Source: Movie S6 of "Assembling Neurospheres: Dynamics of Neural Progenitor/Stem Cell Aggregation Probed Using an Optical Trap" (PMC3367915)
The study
The authors culture neural progenitor/stem cells from adult rat hippocampus as neurospheres, dissociate them into single cells, and use optical tweezers (1064 nm laser, 100X objective) to bring a chosen cell close to another cell or a neurosphere, then move the trap to test whether the two have adhered.

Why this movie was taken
It is part of a test of whether cell-cell adhesion depends on calcium ions. The cells were treated for 1 hour with EGTA, a calcium chelator (1 µM, 500 µM and 1 mM were used in the study; the concentration for this movie is not stated). Two treated cells are brought together so that their surface membranes, rather than filopodia, can interact. Single-panel transmitted-light view, no fluorescent marker. In the companion movies a white cross marks the trap focus, and the X here presumably does the same. The printed clock runs from 0.00 to 10.08 s over 85 frames (about 0.12 s per frame). Scale bar 10 µm.

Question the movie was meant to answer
How do two EGTA-treated cells behave when their surfaces are brought together and the trap is then used to test for adhesion?

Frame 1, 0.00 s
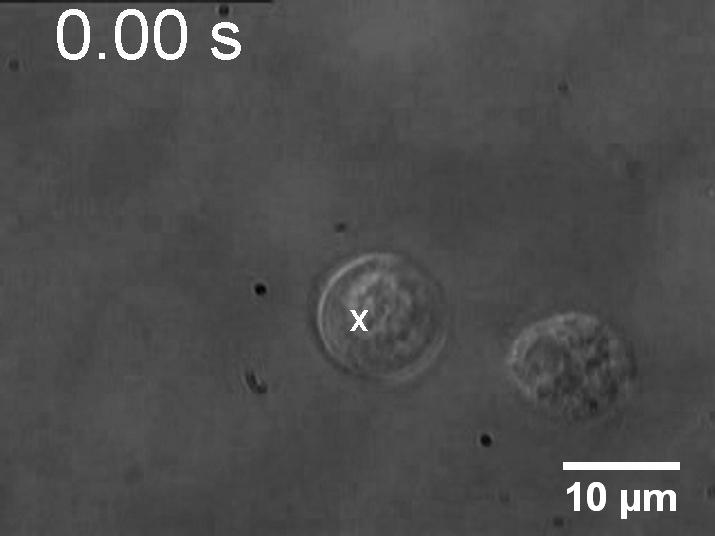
Two neural progenitor/stem cells from adult rat hippocampus, freed from their neurosphere, sit as separate rounded cells with no contact yet. In culture such cells rebuild spheres by sticking to one another. N-cadherin, known from other work as a main adhesion molecule of neural progenitors, needs extracellular calcium to stiffen its ectodomains so that they can bind cadherins on the neighbouring cell; NCAM and other immunoglobulin-family molecules can bind without calcium. EGTA should therefore weaken the cadherin route and spare the others, though how far depends on its concentration, since micromolar EGTA would barely lower the calcium of a millimolar-calcium medium. The trap will press the membranes together, then pull, asking whether the remaining bonds can hold.

At the start, the cell bearing the X, presumably the trapped one, is about 11 µm across with a smooth, continuous rim, as expected of a detached cell whose cortical tension rounds it up. Its partner is similar in size but more granular and less regular in outline, which may reflect its condition or simply a different focal depth. Roughly 6 µm of medium separates them, and no filopodium is resolved bridging it, so any adhesion seen later would have to form after the surfaces meet.

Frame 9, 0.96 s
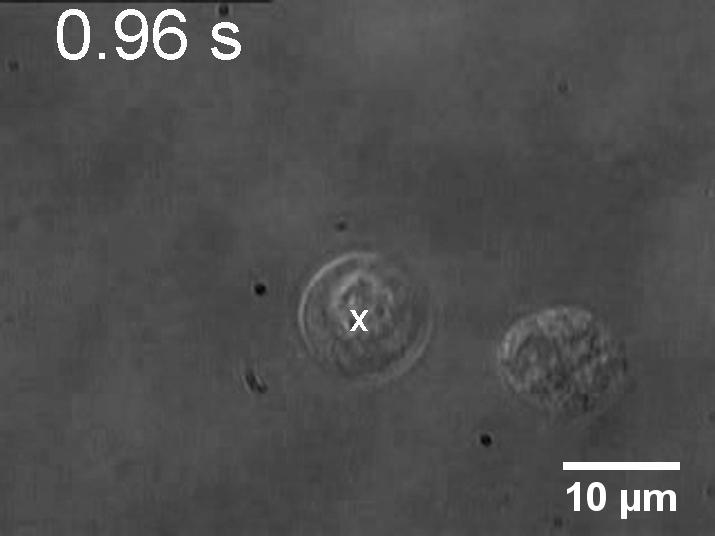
The trap seems already to restrain the smooth progenitor while the sample moves beneath it, and nothing yet tests adhesion. In the first half second the granular partner drifts about 0.7 µm away and a faint out-of-focus speck drifts with it, so the sample itself is moving, yet the smooth cell stays about 1.5 µm off the X. From about 0.5 s partner and speck reverse by nearly 2 µm, and the smooth cell is carried a little over 1 µm the same way. Stage movement explains this better than one cell pulling the other, because no tether is visible.

The smooth cell ends with its textured interior, probably the nuclear region, closer to the X. Optical traps draw higher-index material toward their focus, so capture could contribute, although the differences in travel are still small. The sharper inner ring may mean the cell rose or tilted relative to focus, rather than reorganized inside.

The gap stays at about 6–7 µm. Neither surface visibly bulges, and one second is very short for progenitors to extend new protrusions.

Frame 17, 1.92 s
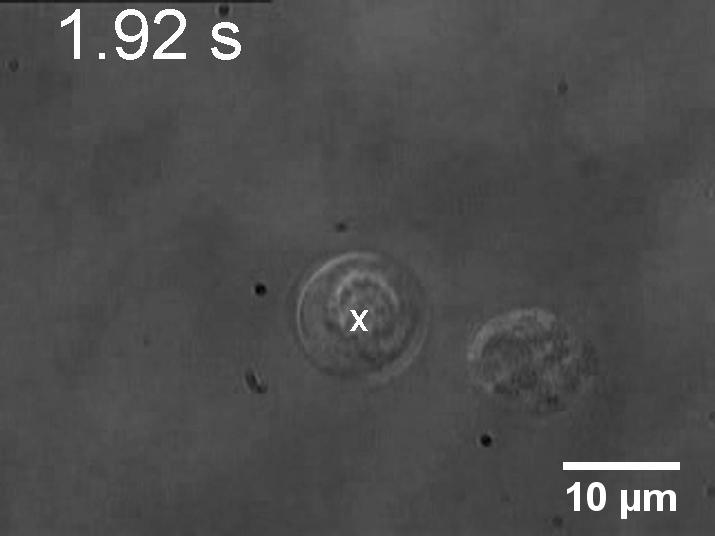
The trap holds the smooth progenitor while the sample carries the granular one toward it, and adhesion is still untested. The granular cell travels about 2.5 µm in just under a second, unevenly and fastest at the end, and the gap narrows from about 6 to 4.5 µm. Progenitors crawl at micrometres per minute at most, so this is not migration, and no filopodium is visible to reel it in.

The smooth cell stays centred within about 0.5 µm of the X, while the out-of-focus speck keeps pace with the granular cell. Flow would usually carry objects at different heights at different speeds, so stage movement is the likelier cause, with the partner resting on or attached to the coverslip, as stated for the companion movie of a pair that adheres. The sharp dark dots that stay still lie in the optics, since they appear in the same places in other recordings.

The partner's granules lose contrast as it moves, probably because it tilts or leaves focus. Both facing membranes stay rounded, with no bulge toward each other. Adhesion molecules reach only tens of nanometres, so whatever EGTA has left functional cannot yet bind across this gap.

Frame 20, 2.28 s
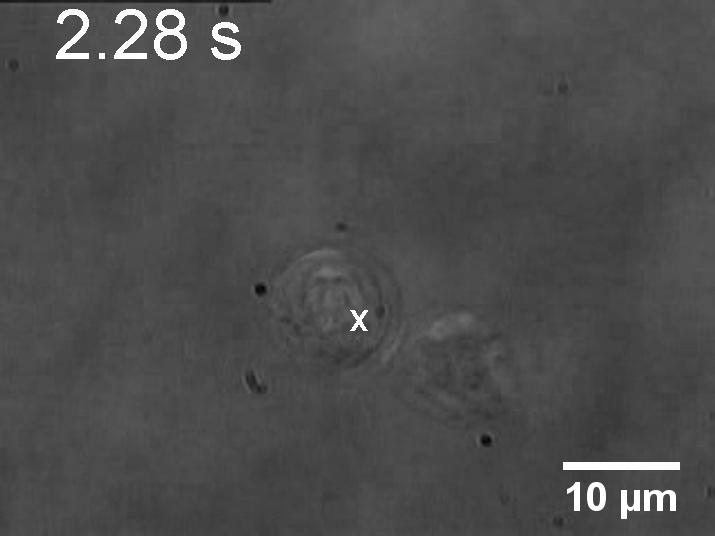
The two progenitors are now being brought almost surface to surface, but the frames do not yet show a bond. The granular cell travels about 6 µm in 0.36 s, most of it in the last 0.12 s, and the gap falls from about 4.5 µm to roughly 1–2 µm, too blurred to measure exactly. Motion this fast is imposed by the stage, not crawling.

The smooth cell also shifts a little over 2 µm the same way, leaving its centre nearly 3 µm off the X. Its smaller displacement fits a trap restraining it against viscous drag of a few piconewtons at these speeds, or more if it lies near the coverslip. Because it begins to shift while a clear gap remains, direct pushing cannot have started the movement, although fluid squeezed between the cells could add to it later.

Neither facing surface visibly flattens, and both cells blur, so they may lie at different heights. Even if the membranes have touched, any adhesion molecules that EGTA left working have had very little time to bind.

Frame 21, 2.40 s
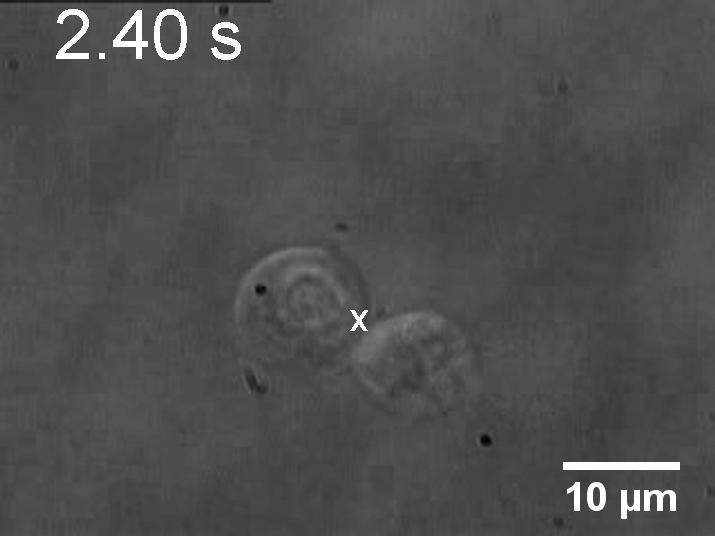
The two progenitors' surfaces now appear to meet, giving EGTA-treated membranes their first chance to bind. The granular cell moves about 4 µm further and the smooth cell about 3 µm the same way in 0.12 s, closing the remaining gap until their outlines touch or slightly overlap. A height difference could still mimic contact. Neither cell visibly flattens at the junction, consistent with light contact between tense, rounded cortices.

The shared motion is not evidence of adhesion, because stage movement or flow, or the partner pushing, would produce it without any bond. The smooth cell's centre is now about 5 µm from the X, which lies near its facing edge, so the earlier idea that the trap holds this cell firmly needs softening: it has probably slipped, or is held only at its margin. The trap may now act close to the junction and help keep the membranes together. Calcium-independent bonds could begin forming, but only a pull will reveal them.

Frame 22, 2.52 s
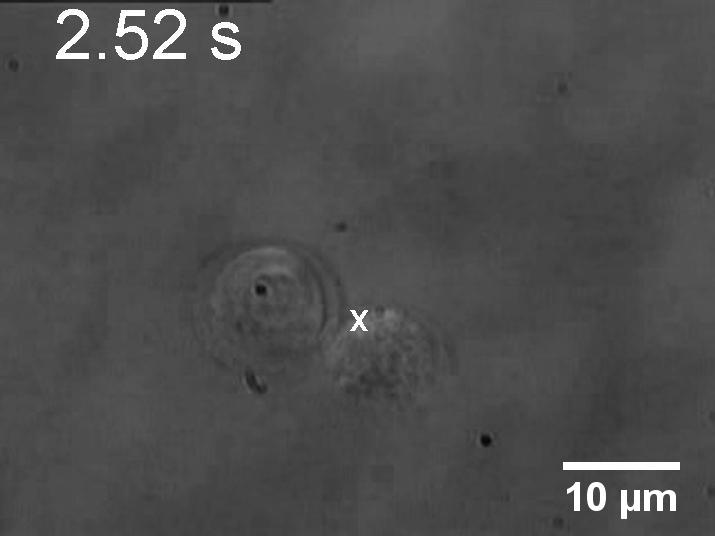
The two progenitors keep moving together, still in apparent contact, and the trap has now probably lost its hold on the smooth cell. In 0.12 s both cells travel about 2.5 µm the same way, so their centres stay about 10.5 µm apart, close to one cell diameter. The X now falls just outside the smooth cell's margin and over the near edge of the granular one. The granular cell still moves as far as the out-of-focus speck that marks the sample, so the trap is not visibly holding it back.

The smooth cell, no longer restrained, now also travels with the sample. Pushing by the partner and drag from the moving medium could both have driven it out of the trap, which therefore cannot hold a cell against much more than the modest forces at work here.

Both cells change height or tilt: the smooth cell gains a double rim, and the granular cell loses its sharp edge while its granules stand out. The contact line is therefore indistinct, and neither cortex visibly flattens. Stage movement would carry unbound cells together just as well, so a tenth of a second of shared travel says nothing yet about bonds surviving EGTA.

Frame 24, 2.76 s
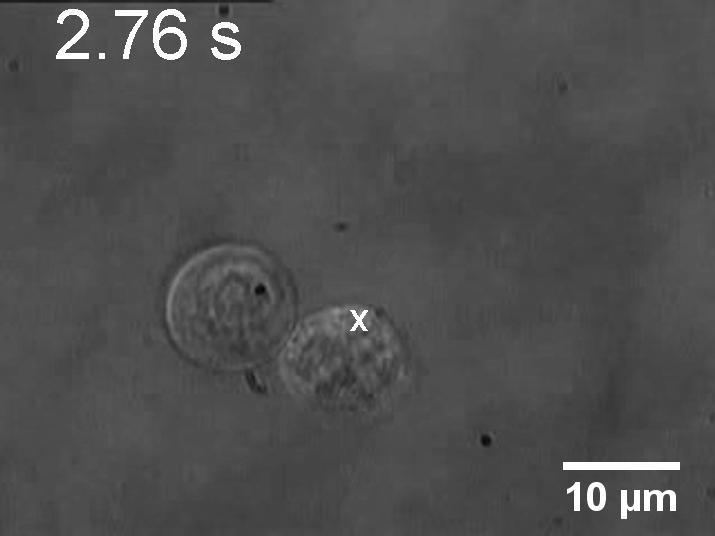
The two progenitors come nearly to rest side by side, and their surfaces now look genuinely apposed. Both cells sharpen into similar focus and their rims meet at a short boundary, so a height difference mimicking contact is less likely than before. Their centres stay about 10.5 µm apart, roughly one cell diameter, and neither cortex clearly flattens, so the membranes seem to touch lightly rather than spread over each other.

The pair travels about 2.5 µm in the first 0.12 s but only about 1 µm in the next. The X now lies inside the granular cell, about 3 µm from its centre. However, the out-of-focus speck slows by the same amount, so the stage is stopping and the trap need not have caught the partner. The smooth cell lies about 11 µm from the X, beyond the trap's reach.

Contact has lasted about 0.4 s. Adhesion molecules spared by EGTA could start to pair in that time, but no pull has yet tested them.

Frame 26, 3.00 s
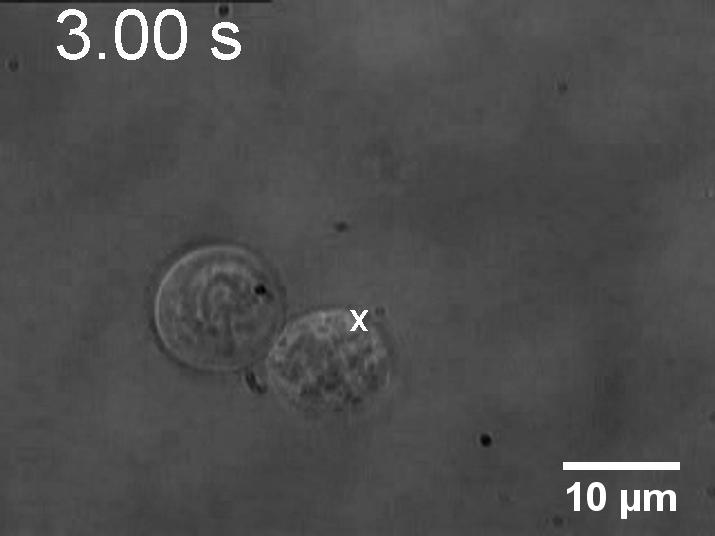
The two progenitors stay apposed as they drift slowly together, so the contact persists but its strength is still untested. Both cells move about 1 µm in the same direction at roughly 4–5 µm/s, slower than just before, and their centres stay about 10.5 µm apart. With no visible stretching or sliding at the junction, the movement puts little load on it. The out-of-focus speck drifts the same way by a similar amount, so residual stage motion would carry unbound neighbours in just this manner.

The granular cell moves away from the X, its centre now about 4 µm from it, which again argues against the trap holding it. The dark rod beside the junction stays put as the cells pass, so it is not a filopodium linking them.

After about 0.6 s of apparent contact, both cortices remain rounded with no clear widening of the boundary. Calcium-independent molecules might already be pairing, but neither cell visibly spreads on the other.

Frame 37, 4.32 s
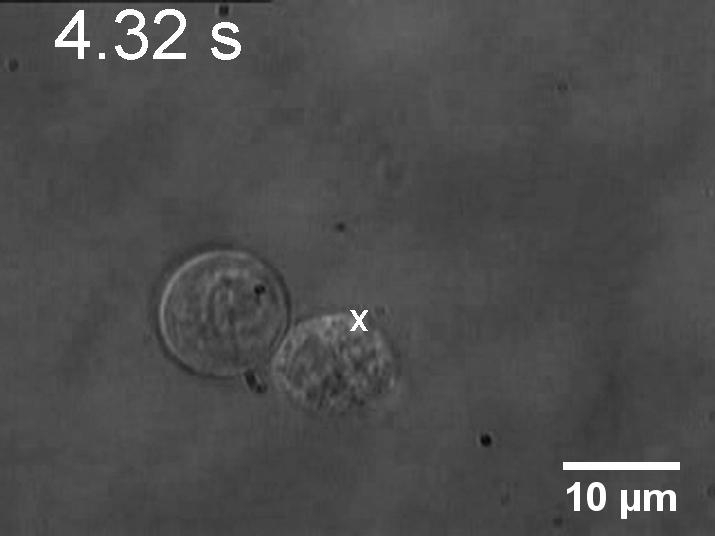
The two progenitors stay apposed through a reversal of their drift, but the junction still has not met a clear pull. Both cells go about 1 µm further in the earlier direction, slow near 3.6–3.8 s, then return by slightly more. Their centres remain about 10.5 µm apart throughout.

Because the partners stay together when the direction reverses, one cell simply pushing the other is now a poor explanation. The out-of-focus speck reverses at the same moment and by a similar distance, so the stage is moving the whole sample; a weak bond could also be present but is not needed. The granular cell's centre stays about 4 µm from the X and follows the sample, so steady trapping of that cell is not evident.

The smooth cell's rim sharpens, probably through a change in height, and the boundary becomes clearer without obviously lengthening. After nearly 2 s of apparent contact, membrane molecules spared by EGTA have had time to pair, but neither cortex visibly spreads over its neighbour.

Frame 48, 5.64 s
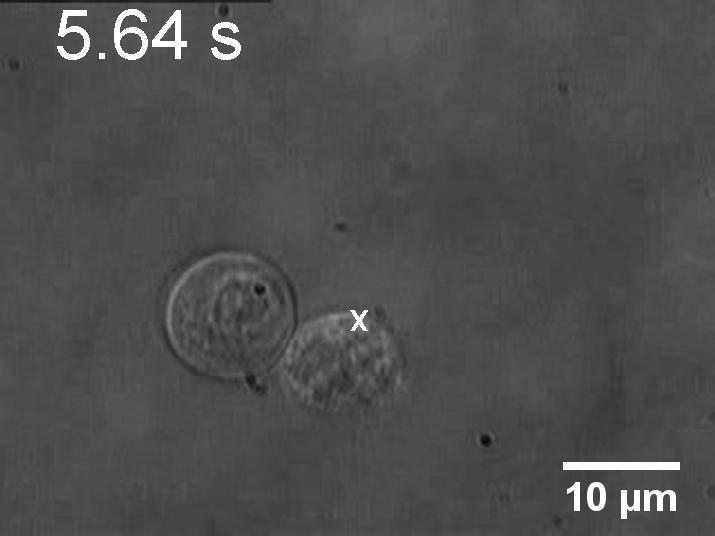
The two progenitors stay apposed while both creep slowly with the sample, so the junction is still not being pulled. Each moves about 0.7 µm over 1.3 s, their centres stay about 10.4 µm apart, and the out-of-focus speck creeps the same way by a similar distance. The granular cell's centre comes from about 4 to 3.5 µm from the X, but because it moves no faster than the sample, a trap pull on its margin is not needed to explain this.

Even if the junction were towing the smooth cell, viscous drag at about 0.5 µm/s would be only around 0.05 pN, or a few times more near the coverslip, far below what single adhesion bonds generally withstand. Staying together is therefore compatible with EGTA having left some bonds, but barely tests them. After about 3 s of apparent contact, the boundary has not clearly widened and no tether or membrane stretching is visible. The smooth cell's clearer inner ring probably reflects a small change in tilt or height.

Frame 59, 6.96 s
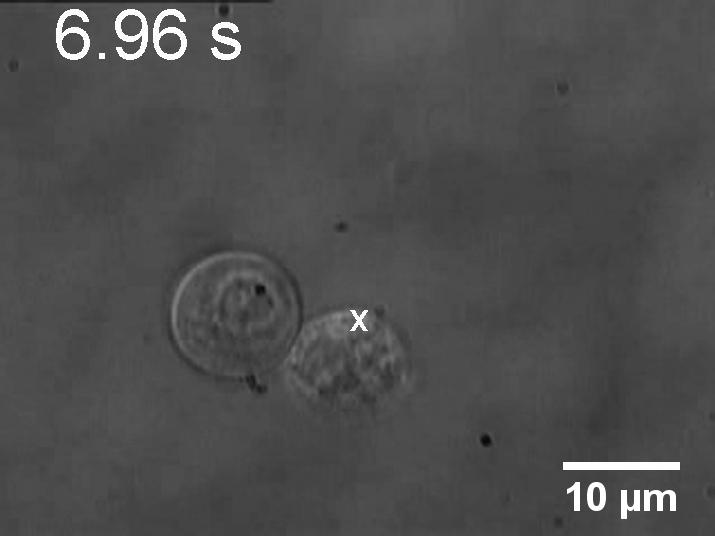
The two progenitors remain apposed as the sample comes almost to rest, and the junction carries almost no load. Both move only about 0.3–0.4 µm over 1.3 s, slower than before, and their centres stay about 10.4 µm apart. The line between the cells keeps its angle, so neither visibly rolls around the other.

The granular cell slides mostly across the line from its centre to the X, which is still more than 3 µm away, instead of moving straight toward it. The trap is therefore not visibly drawing this cell in, and residual stage drift fits better.

After about 4.5 s of apparent contact, any bonds that survive EGTA have not visibly spread the membranes over each other; both cortices stay rounded and the boundary short. In other cells, cadherin binding widens a contact by lowering tension there (PMC3722483), so its absence here fits weak adhesion, though the time is short. The dark dot over the smooth cell stays put as the cell moves beneath it, so it is not an organelle.

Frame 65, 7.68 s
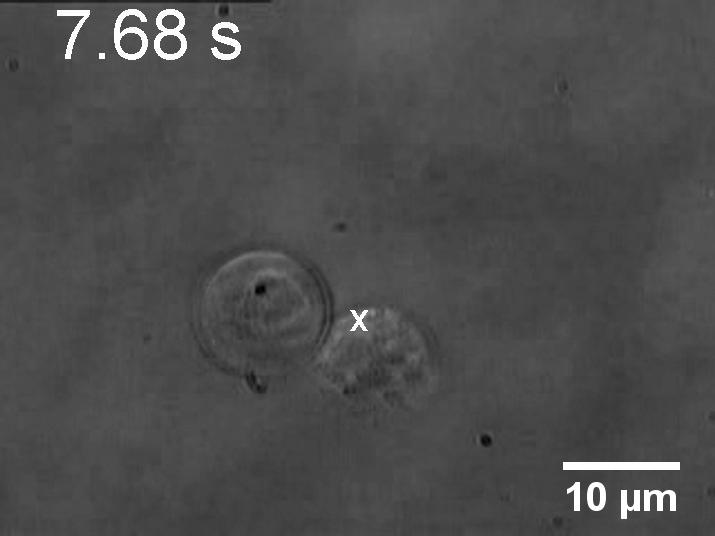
The two progenitors accelerate together and remain apposed, so this may be the start of the pull, though the junction still need not be carrying load. They creep about 0.8 µm in the first half second, then speed up to roughly 6–9 µm/s at the end, a total of a little over 2 µm. The out-of-focus speck accelerates with them, so the stage is now being driven back the way it came. The granular cell passes beneath the X and starts to leave it on the far side without slowing, so the trap is not holding that cell.

The centres stay about 10–10.5 µm apart, with no resolved gap, tether or stretching. If a bond were towing the smooth cell, drag would still be only around 1 pN, which a few bonds spared by EGTA could withstand; shared transport would need no bonds.

The smooth cell regains a double rim and its partner loses contrast, probably through a change in height or tilt, which blurs the boundary.

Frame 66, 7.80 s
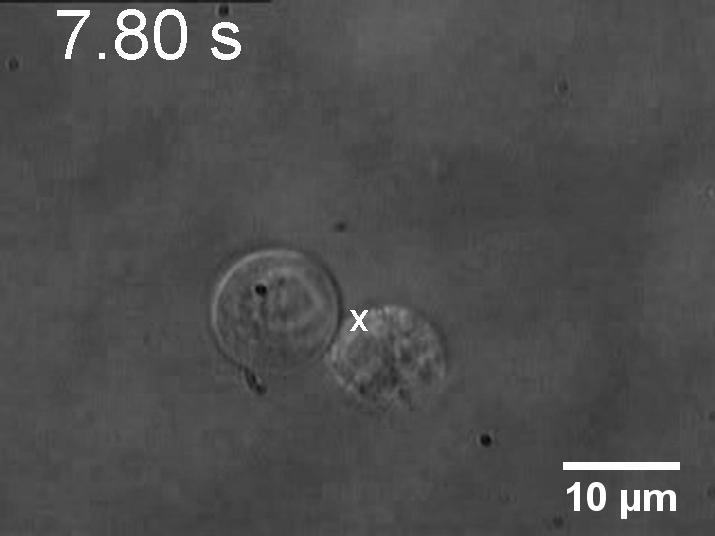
The two progenitors stay apposed as they are carried on together at roughly 8 µm/s, so the junction passes through this faster phase without visibly parting. Both cells move about 1 µm the same way in 0.12 s, and their centres remain about 10.5 µm apart. Any bond towing the smooth cell would feel a little under 1 pN of drag, so this is still a weak test.

The granular cell moves farther from the X, which now lies near its upper margin, while the smooth cell's facing rim comes within about 1.5 µm of it. The trap is therefore not visibly holding the granular cell back, and shared stage motion or flow remains the simplest explanation.

Both cells sharpen, making their short contact clearer: neither cortex visibly flattens, and no tether appears. About 5.4 s of apparent contact has not produced visible spreading, but weak bonds spared by EGTA cannot be excluded.

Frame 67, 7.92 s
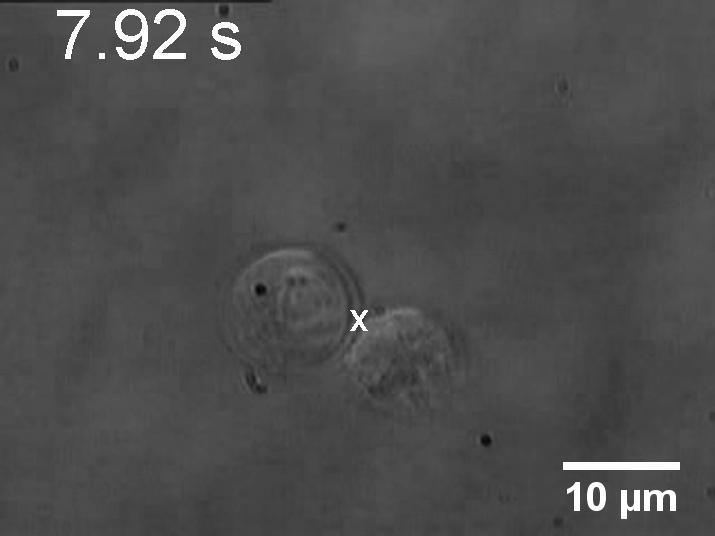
The two progenitors stay apposed as they are carried on faster, at about 12 µm/s, so the junction still does not visibly part. Both move about 1.5 µm the same way in 0.12 s, leaving their centres roughly 10.5 µm apart. If a bond were towing the trailing smooth cell, drag would have risen to only about 1.2 pN, which even a few bonds spared by EGTA could probably bear; shared stage motion or flow would need none.

The X now lies on the smooth cell's facing rim, in the notch between the two surfaces, so the trap could begin to take hold of that cell again. This matters because a trap holding the smooth cell back while its partner is carried onward would finally load the junction. No such lag is visible yet.

The smooth cell's rim doubles and its partner's granules fade, probably because both tilt or change height. This blurs the boundary, but no gap or tether is resolved.

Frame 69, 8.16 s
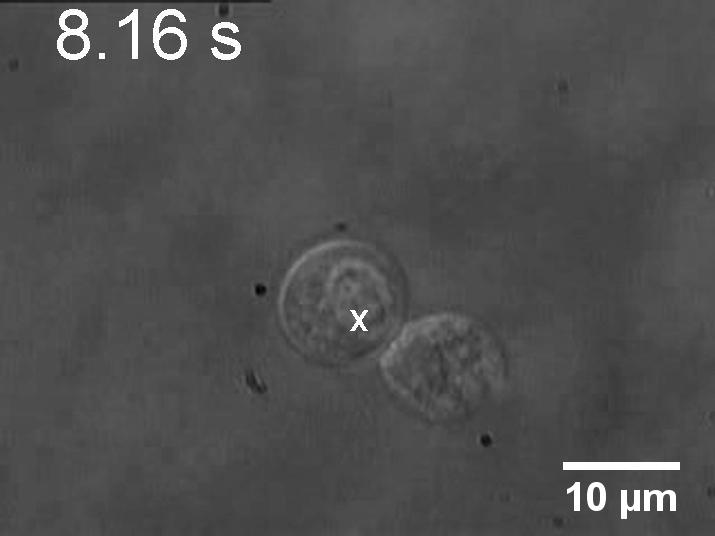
The smooth progenitor is carried back into the trap, setting up a pull on the junction, which still does not visibly part. Both cells travel about 2.5–3 µm in the first 0.12 s, at over 20 µm/s, then only about 1 µm in the next. The out-of-focus speck slows just as much, so the stage brakes the pair. The X comes to lie over the smooth cell's textured interior, about 2 µm from its centre, close enough for the trap to act.

The smooth cell did not lag as I anticipated last time. It moved slightly further than its partner, so their centres close to just under 10 µm, and the line between them turns by several degrees as the smooth cell pivots or slides at the small contact. A trap drawing the cell toward its focus would press it against its partner like this, although the change is near the blurring error. The contact is therefore squeezed, if anything, rather than stretched.

Both cells sharpen, and the granular cell's facing margin looks straighter while the smooth cell's stays round, which could be slight flattening or just its irregular shape. Apparent contact has lasted about 5.8 s, but bonds surviving EGTA remain untested until one cell is held while the other is driven away.

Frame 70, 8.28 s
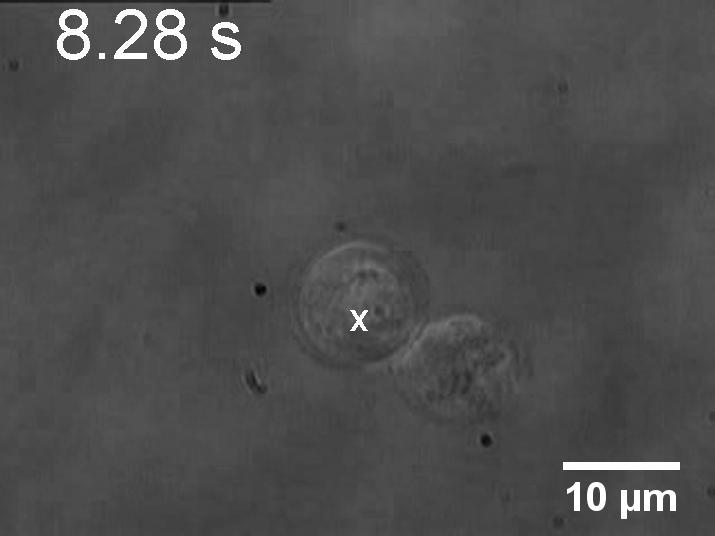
The two progenitors stay apposed as they are carried on together, so the bonds left after EGTA still have not faced a clear pull. Both move about 1.6 µm the same way in 0.12 s, roughly 13 µm/s, and their centres stay about 10 µm apart. The out-of-focus speck speeds up again too, so the uneven travel comes from the stage.

The smooth cell's centre is now about 1.5 µm from the X, which is well placed for trapping. The cell's sideways travel did not bring it straight toward the X, however, and it did not lag behind its partner. A bond pulling one cell after the other would carry only about 1.3 pN of drag.

Both cells blur, probably through a change in height or tilt. The granular cell's facing margin still looks rather straight, but the blurred rims cannot show whether the membranes have flattened together. No gap or tether is resolved.

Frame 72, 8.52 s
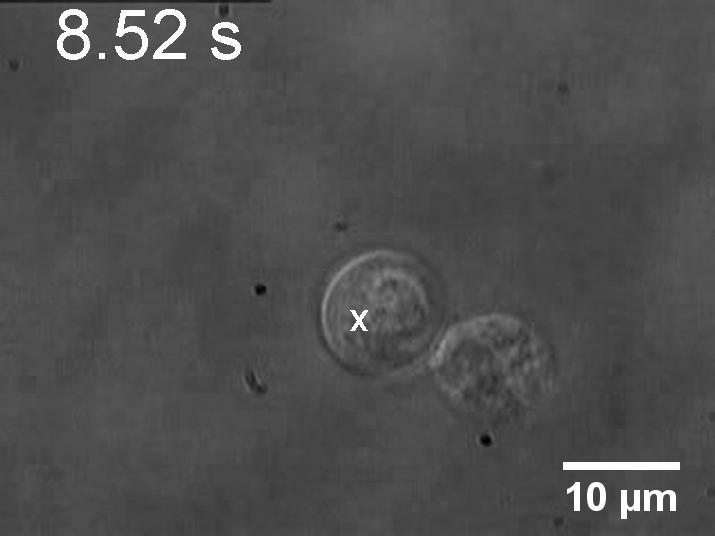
The junction may now be feeling its first slight pull, as the granular progenitor moves a little ahead of the smooth one, but the two surfaces do not clearly part. Over 0.24 s the granular cell travels about 2.8 µm and the smooth cell about 2 µm, both slower in the second half. Their centres go from about 10 to 10.5 µm apart, a change near the blurring error.

The smooth cell also moves toward the level of the X, which now lies on its trailing side about 2 µm from its centre. A trap restraining it would produce such a lag, so recapture looks more plausible than in my last note, though uneven flow or tilting could contribute.

The line between the cells turns by several degrees, suggesting they pivot or slide at a small contact. With sharper focus, the granular cell's facing margin curves again, weakening my suggestion of flattening. No tether is resolved, and whether bonds spared by EGTA hold remains open.

